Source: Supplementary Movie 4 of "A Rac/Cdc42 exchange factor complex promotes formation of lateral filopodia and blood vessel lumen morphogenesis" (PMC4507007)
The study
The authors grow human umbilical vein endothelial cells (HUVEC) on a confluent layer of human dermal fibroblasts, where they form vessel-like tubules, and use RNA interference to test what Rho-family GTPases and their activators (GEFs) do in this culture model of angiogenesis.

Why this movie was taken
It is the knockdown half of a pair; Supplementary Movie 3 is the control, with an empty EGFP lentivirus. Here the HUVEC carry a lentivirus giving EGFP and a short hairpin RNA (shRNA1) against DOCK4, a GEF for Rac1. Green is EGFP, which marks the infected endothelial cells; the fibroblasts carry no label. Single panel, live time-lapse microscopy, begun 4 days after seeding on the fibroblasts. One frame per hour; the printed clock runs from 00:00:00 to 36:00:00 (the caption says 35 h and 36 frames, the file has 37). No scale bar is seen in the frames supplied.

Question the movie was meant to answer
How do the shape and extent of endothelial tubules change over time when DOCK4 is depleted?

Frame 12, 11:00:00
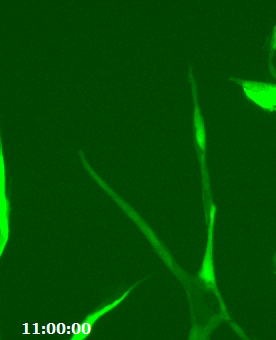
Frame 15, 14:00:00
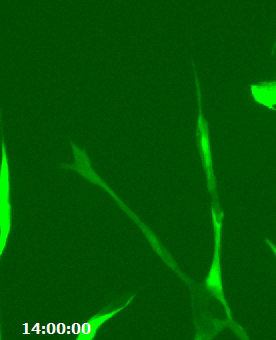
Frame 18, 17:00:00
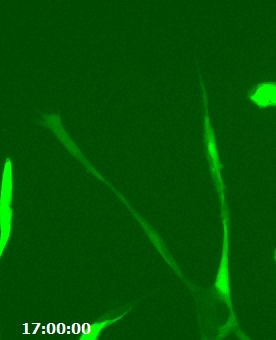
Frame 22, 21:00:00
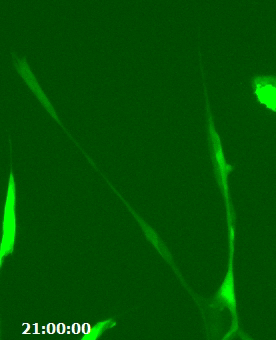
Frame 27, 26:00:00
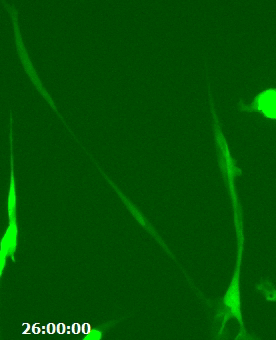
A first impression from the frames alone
Repeated forking cycle in which a losing prong becomes a rear corner and is absorbed as the arm moves on. Seen: the front forks or broadens near 7-8 h, 12-14 h, 17-18 h and, more narrowly, 24 h. From 12 h on, one prong keeps going, the other lags as a corner and merges into the shaft, and the arm is longer afterwards. The episodes lie roughly 5-6 h apart. Known: a tip that keeps both prongs would branch. Inference: the front still makes lateral protrusions but cannot keep two going, so a branching step may be rerouted into steering and elongation. DOCK4 loss could weaken stabilisation rather than initiation; fibroblast tracks could do the same. The rough rhythm comes from one arm sampled hourly.

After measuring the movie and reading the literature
Vessel tip forks, then keeps one prong
The front of one growing DOCK4-depleted endothelial arm forks widely twice and keeps one prong each time, but no rhythm can be shown, three control fronts do the same, and the paper already says that protrusions start and fail without DOCK4.

The test that matters most, a matched count of fork lifetime and fate in control and DOCK4-depleted tips, could not be run: one knockdown arm is readable, and the second knockdown movie is crowded and often out of focus. What follows concerns one arm.

A growing endothelial front that keeps two prongs makes a branch; one that drops a prong merely steers. The first reader saw the dim arm fork and drop a prong repeatedly, and asked whether branching was being rerouted into elongation.

Two wide forks are real, and both lost a prong. At 12-15 h the front widens from about 8 to 31 px; the upper prong runs ahead, the left end hardly moves, and an hour later it is a shoulder on the shaft. At 17-19 h the right prong loses instead. The forks at 6-9 h and 24 h are visible but no wider than unforked frames.

No rhythm could be shown (p=0.65 and 0.51 at 4-7 h lags), though so few events give little power. Nor did each fork lead to growth: the arm crept at about 3.5 px/h through the early forks, then ran at about 14 px/h from 14 h. The largest fork coincides with this change; cause is untested.

Control tubules do the same. Three fronts in two control movies forked and kept one prong, one with a lump left on the shaft; a fourth was still forked when its movie ended. Losing a prong is therefore not special to knockdown. Speed of loss varies: in a Rac1-knockdown movie, one fork kept its second prong for about 15 h before it too shrank to a corner. This speaks against a simple reading in which less Rac1 activity means faster loss, but it is a single fork.

The paper covers the core. Citing this movie, it says protrusions occasionally start without DOCK4 but are not productive. It plots fewer protrusions lasting over 5 h, and its 15 h still shows the largest fork. Supplementary Figs 1j and 2b use the same 5 h rule. It does not describe the losing prong's fate. The nearest outside paper has HUVEC on adhesive networks choosing winning and losing arms; zebrafish tip cells juggle about two protrusions before running straight.

Best reading (inference, about 75%): ordinary leading-edge competition, perhaps guided by unseen fibroblast tracks. A specific DOCK4 role in keeping the second prong is not excluded (about 8-12%) and needs fork lifetimes at many tips in both conditions, at 5-10 min intervals.

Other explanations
(1) DOCK4 loss specifically weakens stabilisation of a second prong, rerouting branching into elongation: about 12%. FOR: paper counts fewer protrusions lasting >5 h in knockdown (Fig 1f); both losing prongs here last <5 h; a spur on the bright arm of this movie stays stunted from about frame 18 to 29 and disappears (43 and the supplied sheets); control tubules grow lasting side branches. AGAINST: 3 control fronts lose a prong in roughly similar time; in the one Rac1-knockdown fork followed, the second prong lasted about 15 h, the opposite of what simple loss of Rac1 output would predict; no repeat in Movie 6. The missing test is the matched count.
(2) Unlabelled fibroblast or matrix tracks choose the winner: untestable here; compatible with the best reading, about 30% as a contributor.
(3) Real 5-6 h oscillator: not supported, low power; about 3%.
(4) Drift, focus, display: about 2%; forks A and B span 3-4 frames at up to 31 px.
(5) Two overlapping cells separating and rejoining: no nuclear or junction label; about 8%.

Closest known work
PMC4507007 (source, opened): same movie, initiation of non-productive protrusions; no tip forks or prong fate.
PMC12757058 (opened, passages), nearest outside paper: HUVEC and macrophages on hexagonal adhesive networks extend competing arms, keep a 'winning' arm and retract 'losing' arms, with seesaw activity. Same cell type and kind of event; differs in imposed junctions, single cells, no DOCK4, no fibroblasts.
PMC12702683 (opened, passages): zebrafish brain tip cells extend and retract about 2 protrusions, then migrate rapidly to target; resembles the slow then fast phases; in vivo, Cxcr4-dependent.
PMC5665473 (opened, passages): HUVEC branched protrusions and CLASP1; cites Fischer 2009 on myosin II and endothelial branching (not opened).
PMC10724141 (abstract only): Rho GTPase protrusion-retraction cycles.
Left as new: only the description, on one DOCK4-depleted arm, that the losing prong stays put and becomes a rear corner within 3-4 h.

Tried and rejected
Rhythm test: nothing found, low power, no positive control. Fork width versus advance: positive but trend-confounded. Width measure for the small forks: does not separate them from unforked frames. Junction-centred ring count: caught the neighbouring arm early and broke on the thin shaft; only front end points used. Drift: weak, with working positive control. Automated control prong counts: useful in Movie 3 frames 10-13 and Movie 5 frames 8-13, noisy elsewhere. Movie 6 as a replicate: many frames unreadable. Correction to my first report: I called the Rac1-knockdown forks short-lived; the zoom shows the one followed lasted about 15 h. Also checked: the connection at the right of the bright arm from frame 32 follows a process reaching in from a neighbouring cell, so I do not count it as a branch made by the arm. Not run: matched fork-lifetime count (too few readable tips). Movies 1, 2, 9, 10 not opened (limit of five).

